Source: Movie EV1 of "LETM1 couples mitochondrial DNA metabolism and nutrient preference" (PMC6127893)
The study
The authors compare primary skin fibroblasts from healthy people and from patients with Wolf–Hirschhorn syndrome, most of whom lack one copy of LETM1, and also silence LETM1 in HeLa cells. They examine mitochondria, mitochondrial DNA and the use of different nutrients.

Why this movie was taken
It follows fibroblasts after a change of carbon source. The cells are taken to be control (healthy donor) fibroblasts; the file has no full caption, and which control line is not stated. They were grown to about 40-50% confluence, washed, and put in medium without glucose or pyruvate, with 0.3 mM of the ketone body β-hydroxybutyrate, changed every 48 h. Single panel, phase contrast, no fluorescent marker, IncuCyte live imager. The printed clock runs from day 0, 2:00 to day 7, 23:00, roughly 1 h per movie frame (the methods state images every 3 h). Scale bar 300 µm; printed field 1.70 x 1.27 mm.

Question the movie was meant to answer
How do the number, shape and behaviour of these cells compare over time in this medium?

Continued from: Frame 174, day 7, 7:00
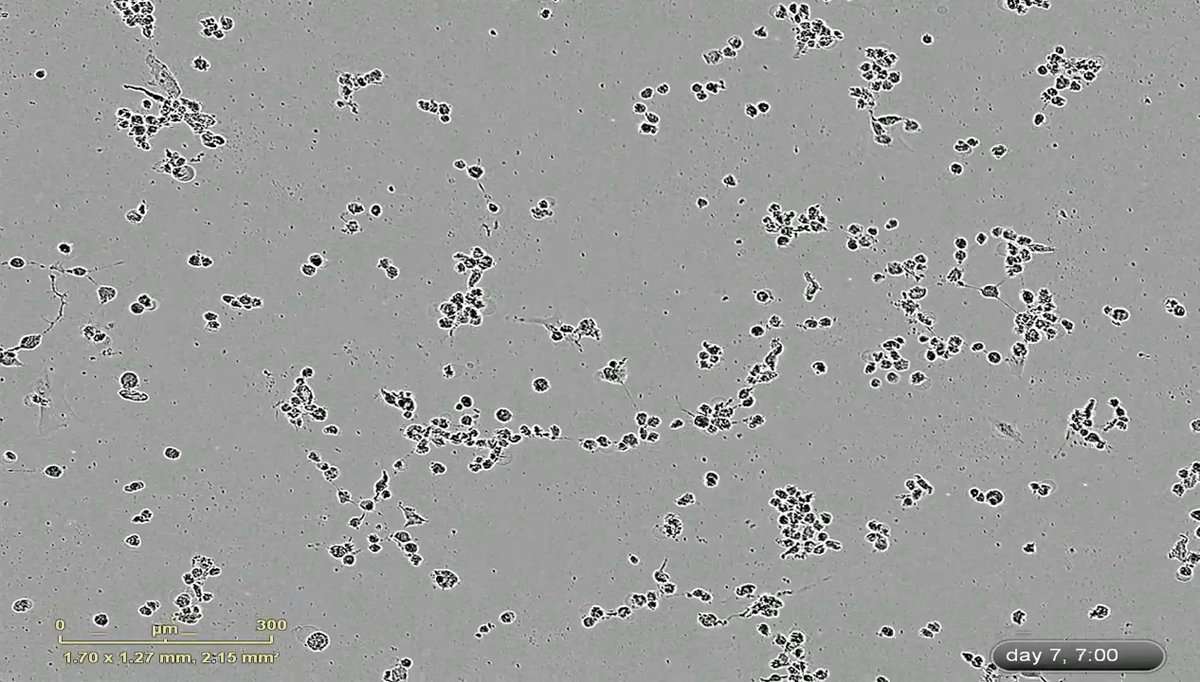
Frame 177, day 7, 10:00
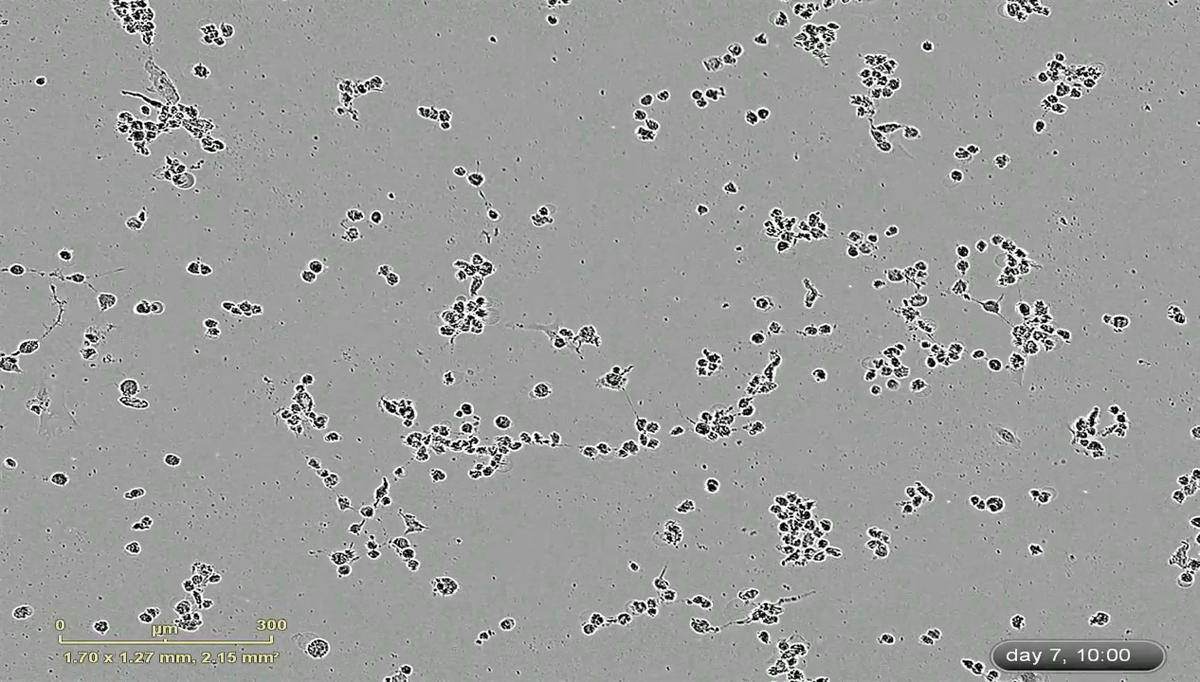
A few fibroblasts are still drawing in their last processes, while most of the culture stays inert. Below the middle, the long, thin process reaching right from the clump near the bottom edge shortens by about a third and becomes denser and beaded over the three hours. On the right, the fine tail trailing from a small cluster persists until 9:00 and is gone by 10:00. A lone cell at the left edge also loses its tail and shifts slightly to the side away from it, as recoil after an anchorage fails would do. The gradual case fits adhesions yielding bit by bit; the sudden one fits a tip releasing or breaking. Residual actomyosin could power either, but elastic recoil needs no ATP.

The tethered cell in the ring keeps its threads to both sides, but its third, upper process shortens and comes free, so its links are beginning to fail. The lone flat cell on the right keeps its length while its body grows denser and its edge sharper, as a cell thickening into a spindle would; this may be active contraction or simply less flattening. The granular upper-left cell stays spread. No round cell respreads, and no regrowth is visible.

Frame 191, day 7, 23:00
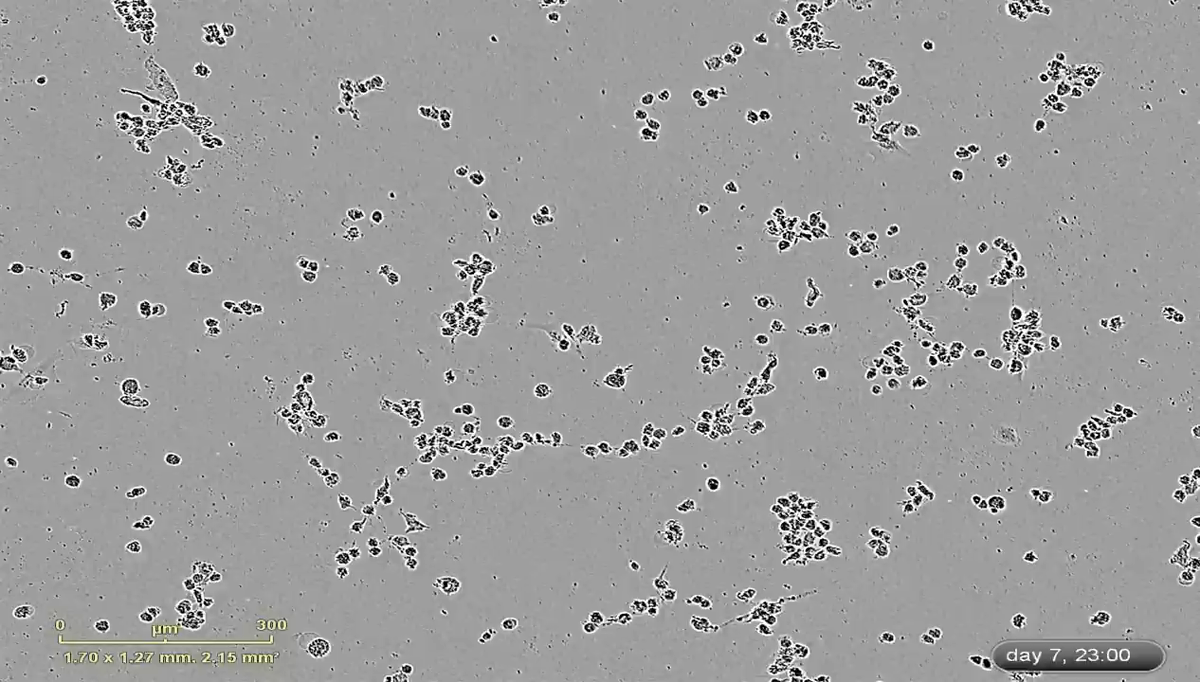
The last tethered fibroblasts let go, and the culture ends as mostly rounded, clumped bodies. Within an hour the cell in the ring on the right loses its thread to the dense cluster and is drawn, soon compact, against the triangular cell on the other side. It was therefore under tension, though elastic recoil and actomyosin contraction both fit. Near the centre, the granular lump rounds up and its thread to the chain is later lost; at upper right, a part-spread group contracts into a lump, leaving faint strands.

Other cells fail at the membrane rather than by retraction. Below the upper-left knot, a dense bubble on one body fades to a pale, wrinkled ghost between 13:00 and 14:00, as expected when a swollen cell ruptures. The lone flat cell on the right stays a dense spindle until 19:00 and by 20:00 is a pale, granular, rounded patch with only faint points left, a sudden loss of contrast that suggests its membrane gave way after days of survival. The granular upper-left cell keeps its outline without moving and may be a dead remnant.

These fibroblasts thus multiplied for about four days, then died, with no general recovery. Without a glucose-fed or no-ketone comparison, this movie cannot show how much β-hydroxybutyrate helped, or which shortage killed them.

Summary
Fibroblasts stay spread and crawl by turning over actin and adhesions. Without glucose or pyruvate, their mitochondria probably supply most of the ATP by oxidising β-hydroxybutyrate, amino acids and stores, while biosynthetic carbon must come from elsewhere. The cells first settled and spread; to about day 4, 3:00 they crawled, rounded for an hour or two as in mitosis, multiplied and aligned in streams. Persistent rounded, granular cells appeared from about day 4, 8:00, some hours after the probable 96-hour medium change. Obvious rounded bodies rose from about 20 at 12:00 to 165 by day 5, 4:00 and roughly 300 by that evening, then levelled off. By day 6, 2:00 mainly clumped round bodies and a few stretched bridges remained. Loose clumps were displaced around day 6, 3:00, probably by handling. The last broadly spread cells failed mostly by day 6, 22:00, and a few tethered or isolated ones by day 7, 23:00. At least one cell rounded, spread again and lasted to day 7, 19:00. Failing energy, redox or biosynthetic supply is a plausible cause, but none was measured.

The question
The fibroblasts first increase, then almost all lose their spread shape. Few, separate spindles and broad cells (day 0, 2:00) become aligned, mobile, dividing streams (day 4, 3:00). Rounded bodies then accumulate among them (day 5, 4:00), dominate (day 6, 2:00), and persist without regrowth (day 6, 22:00; day 7, 23:00). The movie answers clearly for shape and behaviour, and partly for number: rounded bodies can be counted only roughly, spread cells overlap, clumps hide individuals, and bodies may be washed away. Death is inferred from persistent rounding, without a viability marker. In the paper's other movie (EV2, whose cells and medium are not stated here), the field jumps at the same times, yet the cells stay spread into day 7 with only a few rounded at once. Imaging and handling alone are therefore unlikely to explain the death. With one condition and an unstated line, this movie shows neither whether β-hydroxybutyrate prolonged survival nor how patient or LETM1-deficient cells differ.

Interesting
1. Growth turns to widespread death within about a day, starting four to six hours after medium was probably renewed. Spent internal stores, accumulated damage, crowding or stress from the change could explain this better than simple loss of fuel. The timing is clear, the cause uncertain. In other work, healthy skin fibroblasts proliferated in pyruvate-free galactose medium with glutamine, and dying complex I-deficient ones were rescued by pyruvate or aspartate (PMC6235972). Varying seeding density and feeding times, measuring ATP, NADPH and aspartate, and adding back glucose, pyruvate or aspartate would help separate the causes.

2. Dying fibroblasts retract toward attached neighbours, gathering bodies into knots. Residual actomyosin tension could help cells pull one another loose. I am fairly confident of tension where strands are visible, but not that it is active or spreads death. Blebbistatin or ROCK inhibition with traction-force imaging, and laser-cutting of strands, would test this.

3. Some fibroblasts stay spread two to three days after death begins, a rounded one can reflatten, and a few bodies balloon or burst. Rounding is therefore not always the point of no return. Cells may differ in reserves or mitochondrial capacity, and may die by more than one route. The varied timing is clear; the routes are uncertain. Tracking single cells with ATP and membrane-potential reporters, a caspase-3/7 reporter and a membrane-impermeant dye, with and without caspase inhibitor, would help.

